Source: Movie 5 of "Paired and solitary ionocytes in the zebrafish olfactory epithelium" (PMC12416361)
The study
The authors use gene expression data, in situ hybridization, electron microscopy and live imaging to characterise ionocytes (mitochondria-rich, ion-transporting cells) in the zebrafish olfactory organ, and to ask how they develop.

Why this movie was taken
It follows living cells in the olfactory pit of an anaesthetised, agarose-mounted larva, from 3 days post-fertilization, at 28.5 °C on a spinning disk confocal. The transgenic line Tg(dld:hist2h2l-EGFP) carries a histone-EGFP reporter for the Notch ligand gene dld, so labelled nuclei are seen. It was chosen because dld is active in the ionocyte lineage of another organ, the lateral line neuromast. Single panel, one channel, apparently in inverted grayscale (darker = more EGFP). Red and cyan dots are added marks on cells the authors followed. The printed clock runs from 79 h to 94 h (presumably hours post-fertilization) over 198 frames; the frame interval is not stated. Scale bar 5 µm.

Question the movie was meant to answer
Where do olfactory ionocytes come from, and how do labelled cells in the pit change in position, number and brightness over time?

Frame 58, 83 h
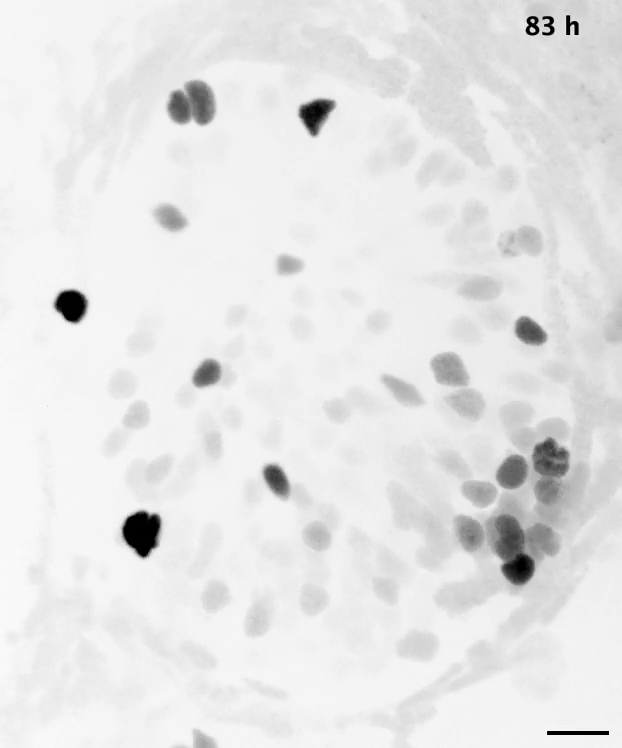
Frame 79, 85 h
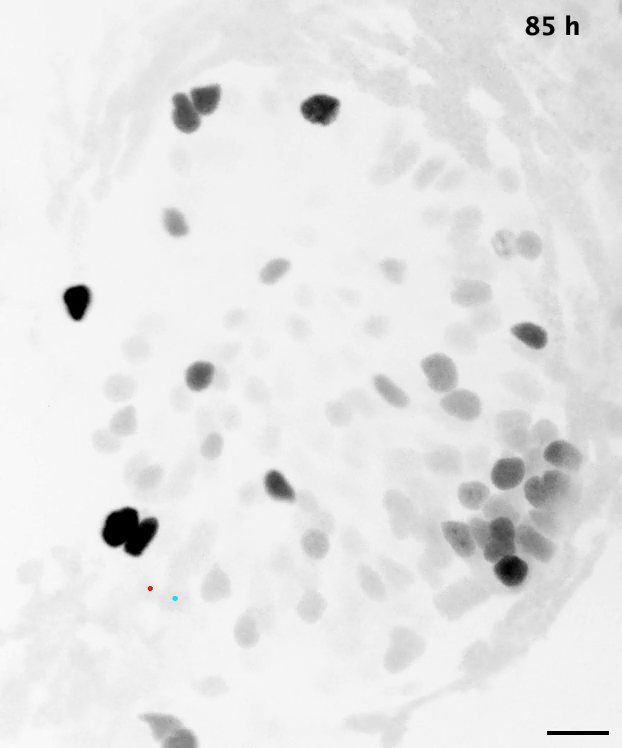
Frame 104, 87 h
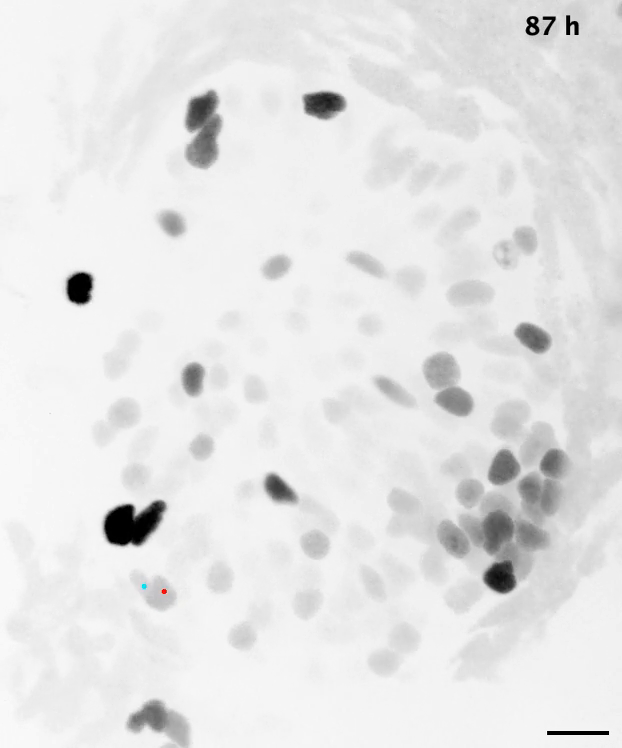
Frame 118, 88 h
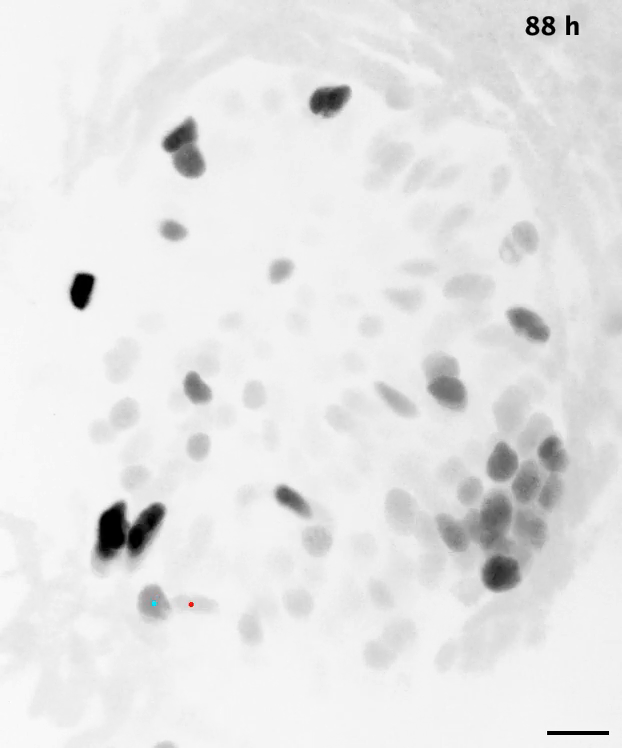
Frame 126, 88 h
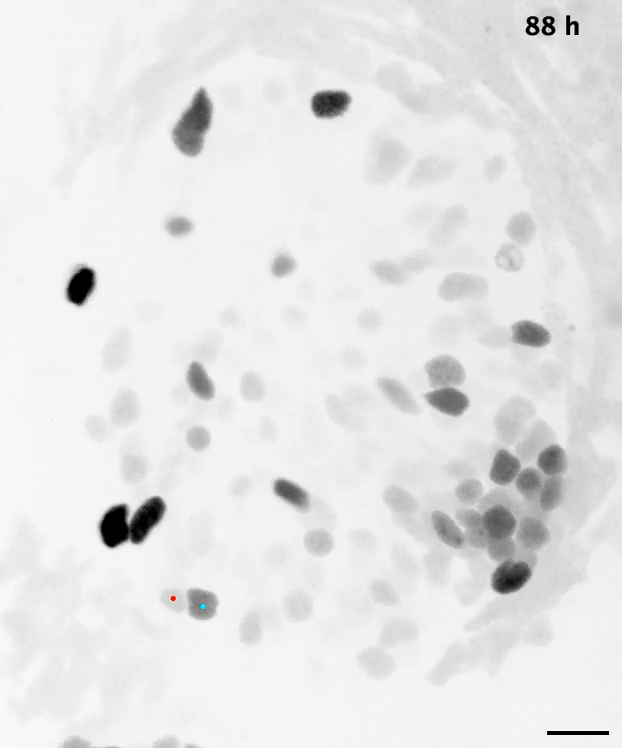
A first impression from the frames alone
The turning pair's reporter levels first converge, then diverge strongly. Seen: the two nuclei are unequal at 79 h, look similar at about 83-86 h, and separate again from about 87 h. By 93-94 h one is nearly saturated and the other is mid-grey, with a clear cleft, so overlap does not explain the last difference. Inference: stable histone-EGFP should not fall quickly, so the paler cell probably caught up before one cell rose again. That is not the simple one-way divergence expected if fate were fixed early; it could mean both express dld before lateral inhibition resolves, or even that the leading cell changes. Identity through the overlaps is uncertain.

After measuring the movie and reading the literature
Nose cell pair evens out, then splits
In one pair of young ionocyte-like cells in the fish nose, the signal of a cell-fate gene starts unequal, evens out for about three hours and then becomes strongly unequal, but the film cannot settle whether the brighter cell at the end is the one that was brighter at the start.

First, the test that came out against my earlier reading. Whether the paler cell overtakes the brighter one depends on identity through one overlap, frames 44-53. Nuclear size, integrated signal and position favour no exchange. Rim brightness at matched depth favours an exchange: the lower-left nucleus becomes and stays the brighter rim (about 120 to 130-137) and the upper-right one falls (about 126 to 109-124), and overlap darkening is too weak to explain this safely. The film cannot decide, and I put overtaking in this pair at about 45%.

What is seen is the sequence itself. Two neighbouring nuclei at the upper-left pit margin begin unequal (131 vs 83 grey levels above background), become nearly equal while separated by a cleft (139 vs 140 at frames 61-71; 145 vs 149 at 83-93) and then part (125 vs 158 by frames 105-119; 122 vs 202 at the end). Clipping appears only late and would hide difference. No division is seen. One cell keeps rising while the other stays near a plateau. The plateau cell's median dips by about 20 levels, but it broadens at the same time and its integrated value does not fall at that step, so reporter loss is not needed.

Across both movies I examined four olfactory pairs. In one, the marked pair of Movie 4, red starts paler than cyan (23 vs 29), passes it at about frames 159-165 (51 vs 47) and ends far above (130 vs 49), with the nuclei never fully hiding each other. Two pairs, including the one asked about, are unresolved because of overlaps, and the fourth does not stay together. A neuromast pair could not be scored. So a change of leader rests on one clear pair.

The general pattern is expected. In neuromast ionocytes the same reporter line shows dld in both daughters and then a high and a low cell, the high one becoming foxi3a+; dld is dispensable there. The source paper reports only that pairs appear, upregulate EGFP and differentiate. Left as new are the olfactory time course with a near-equal phase of about three hours, and the single clear change of leader.

Cause is untested. Lateral inhibition, late activation in one partner, inherited signal and nuclear shape (the paler nucleus is also smaller at first) all remain possible. Raw 3D stacks through frames 44-53, followed by foxi3a and trpv6 staining of the filmed pair, would settle identity and fate.

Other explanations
1. Identities exchange at frames 44-53, so the early leader is also the final leader and the pale cell only catches up for a while (about 50%). For, new test: at equal depth from the edge, the lower-left rim rises from about 115-125 (frames 36-43) to 131-136 at frames 44-46 and stays 130-137, while the upper-right rim falls from 123-131 to 109-117 and settles at 118-124. That matches the bright cell having moved to the lower left. The exposed lobe at 47-50 also has the pale cell's brightness (107-118). Overlap darkening does not explain this away cleanly: at 44-52 the top 3% level rises only to 173-175 from 161-167, and later overlaps give no clear rise above the brighter nucleus (212 vs 216; 179 vs 186-202), although frames 123-127 lie between their neighbours (172 vs 156 and 205). Against: nuclear sizes, integrated signal and position would all have to exchange within about 10 frames. Even then the near-equality stands.
2. Overlap or depth makes the equality (about 8%). Against: open cleft in many frames.
3. Division reset (under 3%): no mitotic figure.
4. Gain, bleaching, clipping (under 3%).
5. Shape: the paler nucleus is the smaller one at first, so part of the early difference may be thinness (contributory, not exclusive).

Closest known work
Nearest: PMC11528218 (opened), neuromast ionocytes, same dld:H2B-EGFP line. dld is on before mitosis and in both daughters, then the reporter becomes asymmetric; the high cell becomes the foxi3a+ cell; the histone-GFP is stable; dld mutants still make ionocytes. What is left as new: this time course in an olfactory pair, and a change of leader in one Movie 4 pair, which I did not find in the passages read.
PMC12416361 (source, opened): pairs upregulate EGFP; no within-pair dynamics.
PMC10259515 (opened): sibling hair cells rotate up to 180 degrees after acquiring Notch identities; no ligand reporter. It makes a position swap in our pair credible.
PMC9372767 (opened): C. elegans lag-2 H2B reporter equal in both AC/VU precursors, then restricted, with histone perdurance; no reversal in passages read.
PMC11722240 (opened): fly gut two-cell Notch-Delta model, both start Delta-high; no reversal of ligand rank in passages read.

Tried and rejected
My first reading, that the pale cell overtakes in this pair, was narrowed after the rim and overlap tests went against it. Division reset: not seen. Fixed-box control nuclei: off target. Main-movie marked pair: red ahead at frames 95-103 (38 vs 26), cyan ahead from 107; brightness continuity (38, 40, 46, 56) suggests the dots may be exchanged at 104-106, so not counted. Movie 4 lower-right cells: 38 vs 68 at frame 65, merged to 84, then 104 (upper) vs 89 (lower) at 90 and 128 vs 156 at 126; both rise, they are no longer touching, so not counted. Movie 4 neuromast pair: cyan ahead at frames 1-75 (96-98 vs 107-125), red slightly ahead at 76-130 (88 vs 79-84), but neighbours touch it and the dot windows are contaminated, so not counted.
Cannot be run here: 3D integrated intensity, raw linear stacks, Notch reporter, foxi3a/trpv6 identity of the filmed pair.

